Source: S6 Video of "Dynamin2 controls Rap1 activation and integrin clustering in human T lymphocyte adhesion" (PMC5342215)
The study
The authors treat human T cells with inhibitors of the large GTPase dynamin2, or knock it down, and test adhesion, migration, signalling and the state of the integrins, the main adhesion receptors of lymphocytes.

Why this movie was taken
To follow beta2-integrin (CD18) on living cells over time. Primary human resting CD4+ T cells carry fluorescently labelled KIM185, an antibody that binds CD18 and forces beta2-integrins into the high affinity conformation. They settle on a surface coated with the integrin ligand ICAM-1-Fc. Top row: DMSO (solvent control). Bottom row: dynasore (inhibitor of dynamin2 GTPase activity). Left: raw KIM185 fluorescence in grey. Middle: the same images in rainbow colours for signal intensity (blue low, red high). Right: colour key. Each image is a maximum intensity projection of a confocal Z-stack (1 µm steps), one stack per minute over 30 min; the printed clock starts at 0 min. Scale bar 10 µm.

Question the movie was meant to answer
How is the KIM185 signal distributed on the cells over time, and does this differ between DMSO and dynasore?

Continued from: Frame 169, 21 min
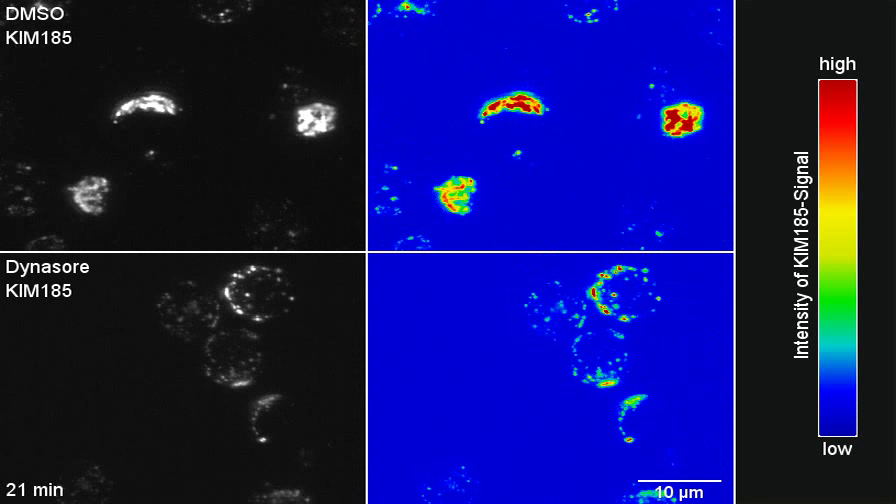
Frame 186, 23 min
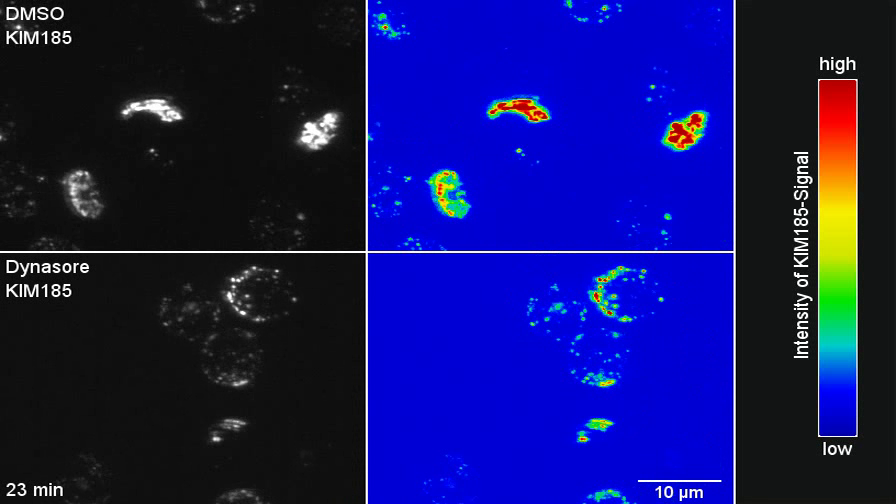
The well-labelled control T cells now all carry CD18 in elongated or one-sided masses. The crawling cell's has lengthened to about 6 by 4 µm, weighted along one long flank and sparser on the other, and the pointed corner has largely smoothed into that flank, so it was not a new rear. The formerly capped cell's mass has stretched from round to a slanted oblong of about 6 by 3-4 µm and shifted over 1 µm. It now lies nearly 7 µm from the group of puncta fixed at its former site, so they are clearly separate: integrin left on ICAM-1 or in shed membrane, as when LFA-1 adhesions release slowly [PMC2994845]. The stray punctum between is no longer distinct. The middle cell's crescent has held for three successive stacks, favouring a sustained CD18 cap over fleeting contraction; cortical flow or KIM185 crosslinking could maintain it.

Under dynasore, the best-labelled crescent also persists, still as separate beads, while the patch-bearing cell's streak has loosened into puncta. The small cell's arc has become two clusters about 2 µm apart and shifted 4-5 µm, which a turning cap explains without folding. The cell at the field's lower edge moved similarly, suggesting drift of weakly attached cells.

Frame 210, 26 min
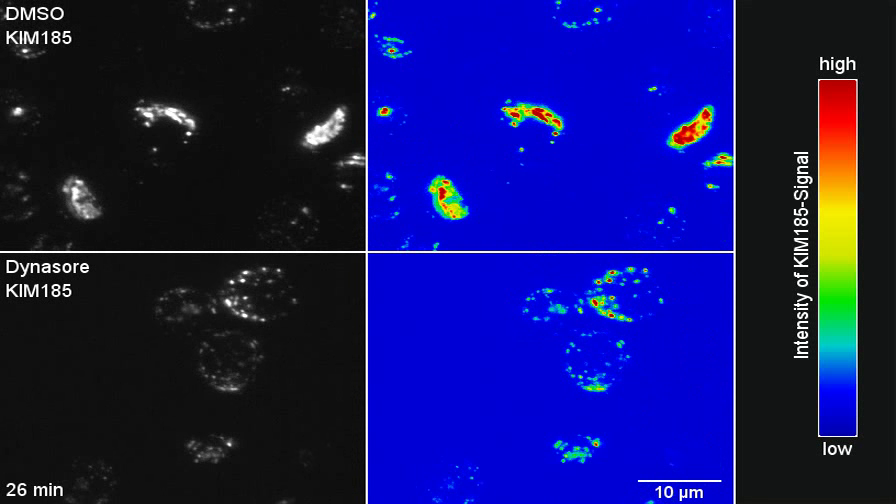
The control T cells keep CD18 massed while the masses change outline. The crawling cell's label spread and dimmed by 25 min, then narrowed and brightened by 26 min, while its total signal changed only by about a tenth. That fits a cap turning from face-on to edge-on, or brief spreading, better than gain or loss of integrin; contraction is possible. The formerly capped cell's mass has lengthened to nearly 7 µm and now curves slightly, suggesting a crescent of the kind the middle cell shows. The middle cell's crescent moved about 1.5 µm and is breaking into separate clusters, leaving puncta at one end, so its cap may be loosening; the older spot on its concave side has hardly moved. A new cell with CD18 in parallel bands has entered beside them, so banding is not peculiar to the cells followed.

Under dynasore, the small cell carries its arc on one side, then another, and finally shows scattered puncta. A cap on a turning, sparsely labelled cell would explain this well, although no outline is visible to prove it. The larger cells keep beaded, one-sided CD18 and stay mostly round; the lower-edge cell has almost left the field, while the CD18 patch it uncovered stays in place.

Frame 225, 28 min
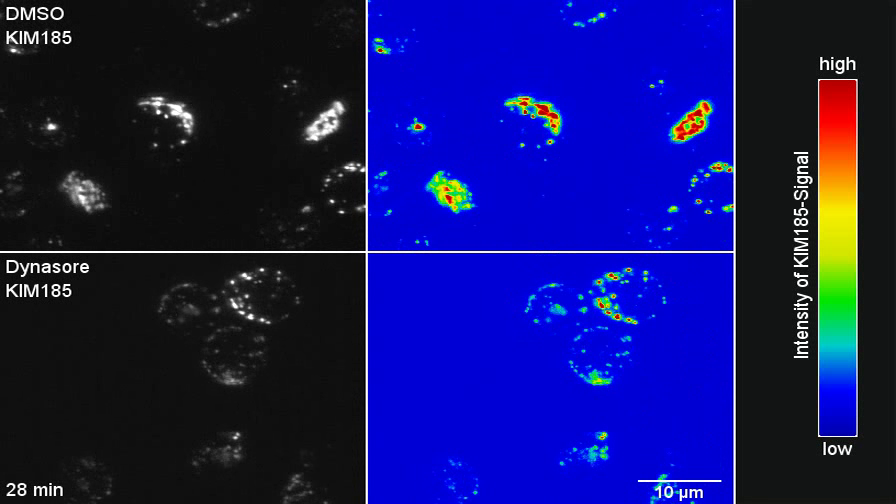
The well-labelled control T cells are best read as rounded cells with one-sided CD18 caps. In the middle cell, the crescent tightened at 27 min, then opened by 28 min into a wider arc whose puncta continue around a dim outline about 6-7 µm across. The old spot, which has now moved in toward the arc by about half a micrometre in 2 min, probably lies on this sparsely labelled side.

The crawling cell's label narrowed into a bright, curved band, then broadened and dimmed within a minute, with its total signal nearly unchanged. A cap seen edge-on, then face-on, as the cell turns would explain this, though contraction remains possible. The newcomer's bands have opened into a rounded rim, denser on one side but made of separate bright beads, so not every well-labelled control cell fuses its clusters. A dim new control cell with one central bright spot has also settled in.

Under dynasore, the best-labelled crescent stays beaded and the patch-bearing cell's CD18 spreads slightly inward. Both treatments therefore show polarity; the clearer contrast is dense, partly fused caps in the three control cells followed against discrete clusters under the drug, in few cells.

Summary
Β2-integrin, mainly LFA-1 in T cells, anchors lymphocytes to ICAM-1 and couples to actin, whose flow can carry it across the cell. KIM185 holds it active, so the signal maps labelled integrin rather than natural activation. At 0 min most cells in both groups were round with scattered CD18 puncta, although a few already had one-sided signal. From 2 min one control cell elongated and crawled. Its rear stretched into a thin CD18-bearing tether that crept under 3 µm until 11 min, was reeled in from 12 min and had been absorbed by 19 min; a few puncta stayed fixed at the old tail tip. Between 5 and 14 min the well-labelled control cells packed their CD18 into dense, partly fused masses with little change in total signal. These were probably caps on wider, sparsely labelled cells, as the middle cell showed at 28 min, so changes in their outline need not be cell contraction. Dynasore cells also formed and kept one-sided CD18, but mostly as separate beads on round outlines. Several drifted, and none clearly crawled. CD18 was left fixed on the surface in both groups.

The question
Partly answered. In both groups CD18 changes from scattered puncta to a one-sided distribution in several cells. The area holding half of a cell's signal falls about equally: from 11-12 to about 6 µm² in two control cells and from 10 to about 5 µm² in the best-labelled dynasore cell. The difference is in the clusters. Their half-width roughly doubles in the controls (0.3 to 0.5-0.6 µm) but stays near 0.3 µm under dynasore. The crawling control cell, of similar total brightness and not saturated at 20 min, also shows the wide clusters, so display saturation alone does not explain this. Dynasore therefore goes with less merging and little elongation, not with loss of polarity. The evidence is limited: few cells are well labelled, a late control newcomer was beaded, and faint control cells stayed round and punctate. In the companion phase-contrast movie on ICAM-1 (S3), most unstimulated control cells also stay round, so one crawling cell says little about migration. Projections cannot separate surface from internal CD18.

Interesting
1. Polarisation and coalescence may be separable. Under dynasore CD18 gathers on one side but stays beaded, so dynamin2 might help clusters merge, through cortical actin or endocytosis. Confidence is low to moderate, because only one dynasore cell is bright enough to compare and dynasore also alters cholesterol, rafts and actin independently of dynamin [PMC4396812]. Test dynamin2 knockdown with rescue, comparing cells matched for label and imaging actin.

2. Active integrin holds the rear but lets go piecemeal. The tether slipped, then was reeled in, while the capped control cell and one dynasore cell left CD18 patches fixed for over 10 min. Blocking calpain, which normally releases LFA-1 adhesions, likewise gives drawn-out rears and LFA-1 trails [PMC2994845]. I am fairly sure of the retrieval and the deposits, unsure whether KIM185 causes them. Compare a non-activating CD18 Fab, with a membrane dye and TIRF.

3. Dense caps may partly reflect crosslinking by bivalent KIM185, or uptake of CD18. The merging is clear; its cause is open. Compare Fab fragments with intact antibody, quench surface fluorescence to reveal internal CD18, and omit ICAM-1.

